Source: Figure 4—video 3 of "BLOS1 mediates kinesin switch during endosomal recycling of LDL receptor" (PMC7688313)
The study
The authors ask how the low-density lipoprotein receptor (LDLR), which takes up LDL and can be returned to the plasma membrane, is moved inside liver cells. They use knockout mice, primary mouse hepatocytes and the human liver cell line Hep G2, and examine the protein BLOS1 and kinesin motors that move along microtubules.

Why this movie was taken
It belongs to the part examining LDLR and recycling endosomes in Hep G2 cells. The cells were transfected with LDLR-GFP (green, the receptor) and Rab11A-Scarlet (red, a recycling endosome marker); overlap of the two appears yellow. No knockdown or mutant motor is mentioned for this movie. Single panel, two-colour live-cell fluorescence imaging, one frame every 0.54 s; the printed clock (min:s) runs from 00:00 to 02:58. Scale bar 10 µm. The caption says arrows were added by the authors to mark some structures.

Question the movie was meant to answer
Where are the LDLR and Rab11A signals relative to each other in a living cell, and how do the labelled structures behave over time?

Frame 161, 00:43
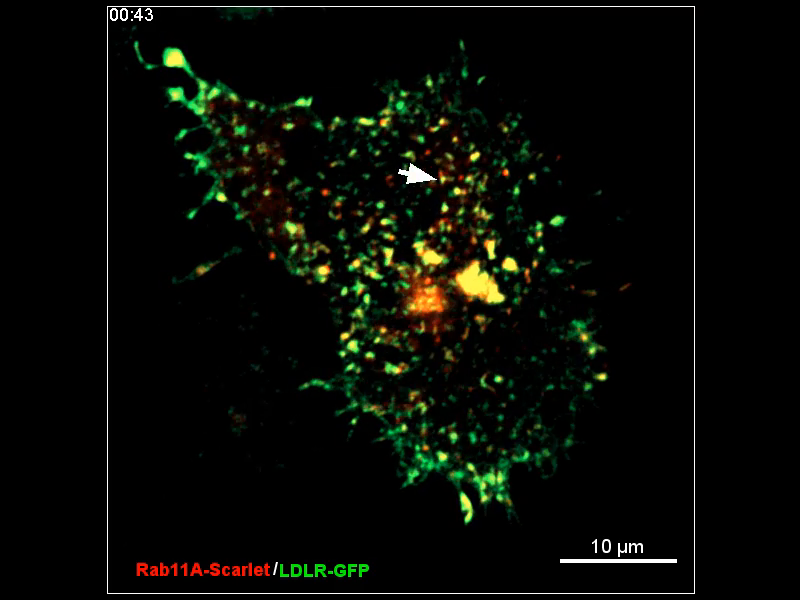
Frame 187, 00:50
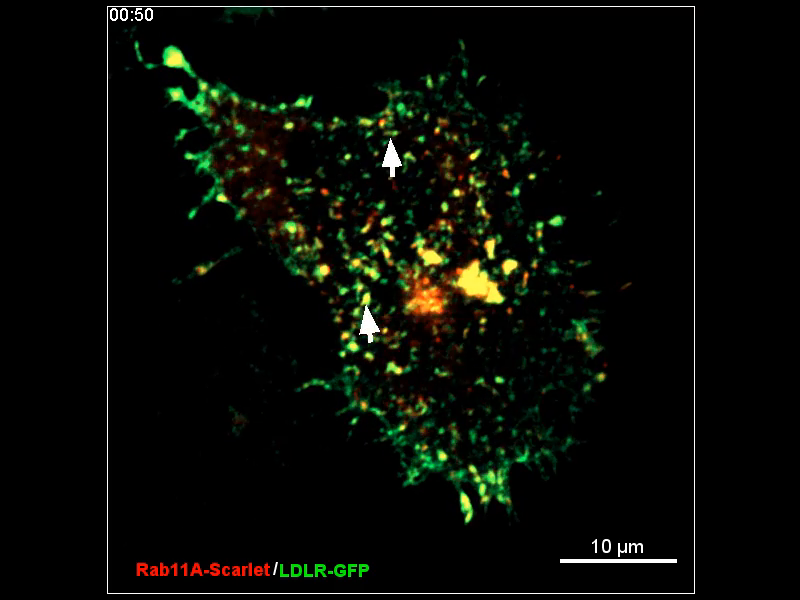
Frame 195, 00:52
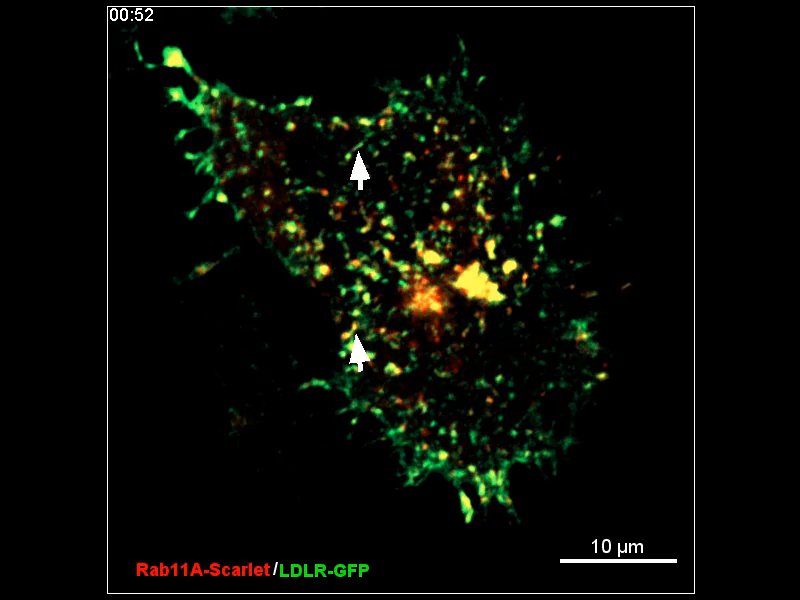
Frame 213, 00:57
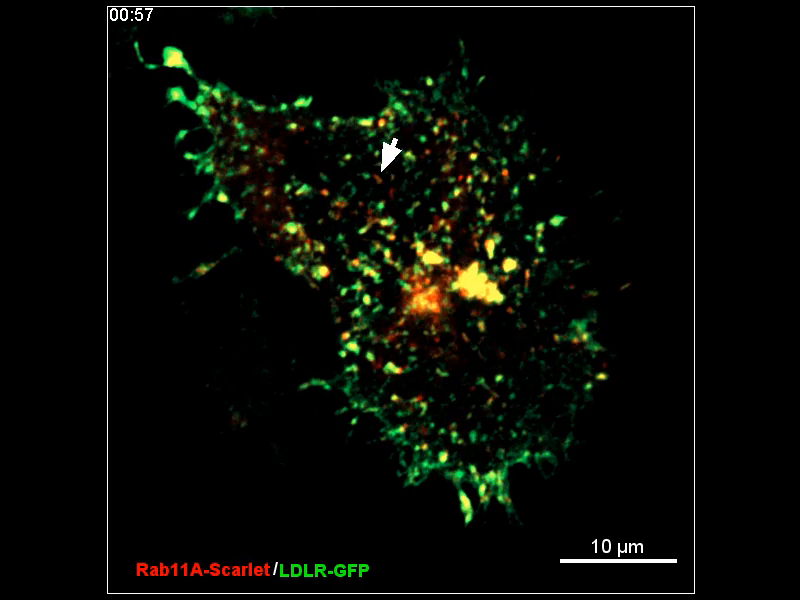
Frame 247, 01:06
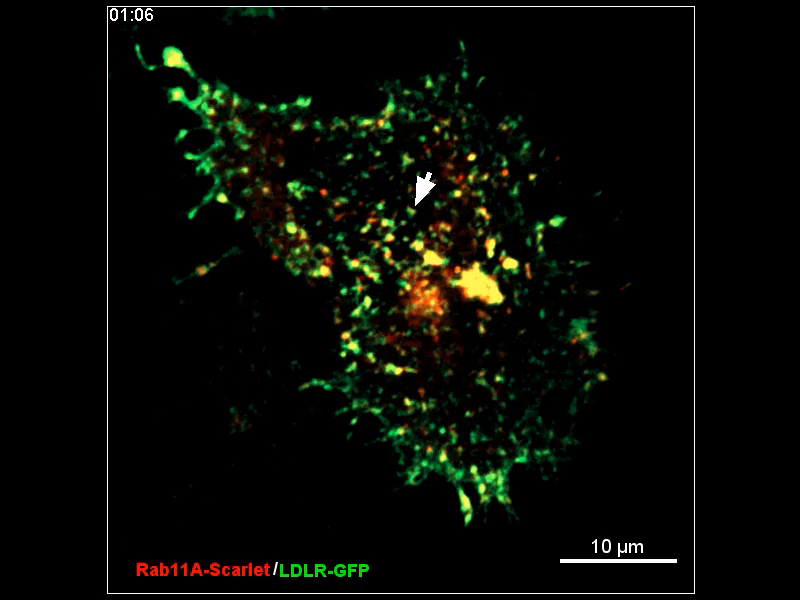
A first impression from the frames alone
Parked Rab11A-rich, LDLR-poor spots stay fixed for a minute or more while carriers pass. The frames show compact spots strong in Rab11A and weak in LDLR at nearly the same position in sheet after sheet. One lasts from about 00:35 to 02:58, and one beside the cluster from about 01:56 to 02:58. The upper-right one is already present at 00:00 and stays for over a minute. Double-labelled and LDLR-rich neighbours shift around them. The notes treat stalls as pauses of seconds to tens of seconds, so these could be a separate class. Inference: they may be recycling endosomes held by an anchor (ER contact, actin, septin or a stable microtubule) and largely outside receptor traffic. Overexpressed Rab11A on inert membrane or an autofluorescent granule would look similar. At 01:11 the authors' arrow tip falls almost on one of these spots, which weakens the continuity of the reversal run reported at 01:08 to 01:12.

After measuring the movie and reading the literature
Parked recycling spots are not always receptor-poor
In one cell, 3 of 3 listed spots rich in a recycling marker sit almost still for over a minute, but receptor-rich spots park at least as often by track count, and one of the three was receptor-rich until it abruptly lost about half its receptor signal, so a separate receptor-poor class is not supported.

Some needed tests cannot be run: no other listed movie images LDLR, there is no untransfected red control, and nothing labels ER or actin. What holds the spots is therefore untested, and all LDLR statements rest on one cell.

Recycling endosomes carry receptors back to the surface. The question was whether some Rab11A spots are a separate, stationary, LDLR-poor kind. The parked spots are real, 3 of 3. At the true frame rate, the spot between protrusion and Rab11A corridor moves 0.03-0.06 um (SD) for about 142 s, the one left of the cluster is parked for about 70 s after a slow drift, and the upper-right one for about 77 s. None is a place visited by different vesicles in turn.

The separate class is not supported. First, spot 1 was not LDLR-poor at first: it was yellow until about 00:33, when its green halved in about 1 s (124 to 62) while its red stayed at 153. Second, spot 3 is not anchored for good: it hops about 1.4 um, pauses about 5 s, returns and vanishes. Spot 2 holds appreciable LDLR (G/R 0.56-0.85). Third, across 890 tracks dwell is weakly longer for LDLR-rich spots (rho +0.11), and among bright interior spots stays of a minute or more are 3/13, 7/25 and 18/62 in rising LDLR classes, a difference that is not significant. Against this, LDLR-poor spots spend a slightly larger share of spot-time in such stays (0.55 versus 0.49), and the linker misses fast carriers, so a small special subset is not excluded.

The best explanation is that Rab11A endosomes often park, as the authors state and as the same tracker finds in two other Rab11A movies, and that their LDLR content varies. Autofluorescence is unlikely for spots 1 and 3 but has no direct control. The 01:11 arrow passes beside spot 1 without moving it.

The separation at 00:33 is one event. For a split: red and green drifted together for 32 s, and the lost green first appears next door. Against: a carrier was passing, the local green sum later falls from 13.2k to 8.7k, losses and gains on parked spots are nearly balanced (18 and 12), and shifting green produces more such steps. Two touching organelles sliding apart is about equally likely. The nearest ideas in print are tethered-endosome fission (PMC2533098) and Rab11 kiss-and-run (PMC9359993).

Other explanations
1. Separate class of anchored, LDLR-excluding endosomes (about 12%). For: tight parking of spots 1 and 460,178; spot-time share 0.55 versus 0.49. Against: no dwell-LDLR link by track, spot 1 was LDLR-rich until 00:33, spot 3 hops and disappears.
2. Autofluorescent granule or inert overexpressed Rab11A membrane (about 8%). For: no untransfected red control found; Rab11A is overexpressed. Against: spot 1 co-drifted with LDLR, spot 3 moved in two directions; neither excludes it, least for 460,178.
3. For spot 1's LDLR loss, two unresolved touching organelles sliding apart (about 50%). For: LDLR losses and gains on parked spots are nearly balanced (18 and 12); green shifted by 12 px gives 58-62 losses and 50-59 gains, so such steps arise readily by chance overlap; a carrier passes just above at frames 115-121. Against: red-green co-drift for 32 s (r=0.96 in x, 0.90 in y, mean separation 0.095 um), above all 82 neighbouring Rab11A tracks in x (maximum 0.83). That comparison is red-to-red and x only, so it is an imperfect null.
4. Bleaching, focus or display change as cause of that loss: unlikely, since red is unchanged in the same frames and green appears next door.
5. Different vesicles in turn: rejected by the unbroken full-rate tracks.

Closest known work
Nearest: PMC7688313 (source, opened): same cells and movie; static versus active Rab11A endosomes reported, without LDLR content or dwell. Left as new: only the LDLR content of parked spots and one LDLR loss event.
PMC2533098 (passages read): myosin-Vb as dynamic tether of peripheral endosomes, with a model in which the bulk stays while a daughter vesicle leaves; HeLa and transferrin, not LDLR.
PMC9359993 (passages read): FERARI kiss-and-run of Rab11 vesicles on SNX1 sorting endosomes, residence times in ~4 s steps in HeLa; here the two signals stay together at least 32 s and SNX1 is not labelled.
PMC9305350 (passages read): RAB10 promotes LDLR recycling from RAB11-positive endosomes in HuH7; no single-endosome dynamics in the passages read.
PMC9203059 (passages read): Rab11 family vesicle dynamics; no matching passage.
PMC6356010 (title and abstract only, not opened): Rab11FIP links to transport and tethering.

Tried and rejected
Successive occupancy (rejected). Drift, bleaching and focus. Separate dwell population by LDLR content: none by track, slight opposite tilt by spot-time. General LDLR unloading from parked spots: 18 losses versus 12 gains is no convincing bias, and shifted controls give more events. Co-drift against neighbouring tracks: supportive but imperfect. Local green budget: conserved to frame ~155, then not. First percentile map ran out of memory, redone. Fast-mover count found only 2 tracks, so mobile spots are under-sampled; spot 3's hop is the visible positive control, found by a separate single-spot tracker.

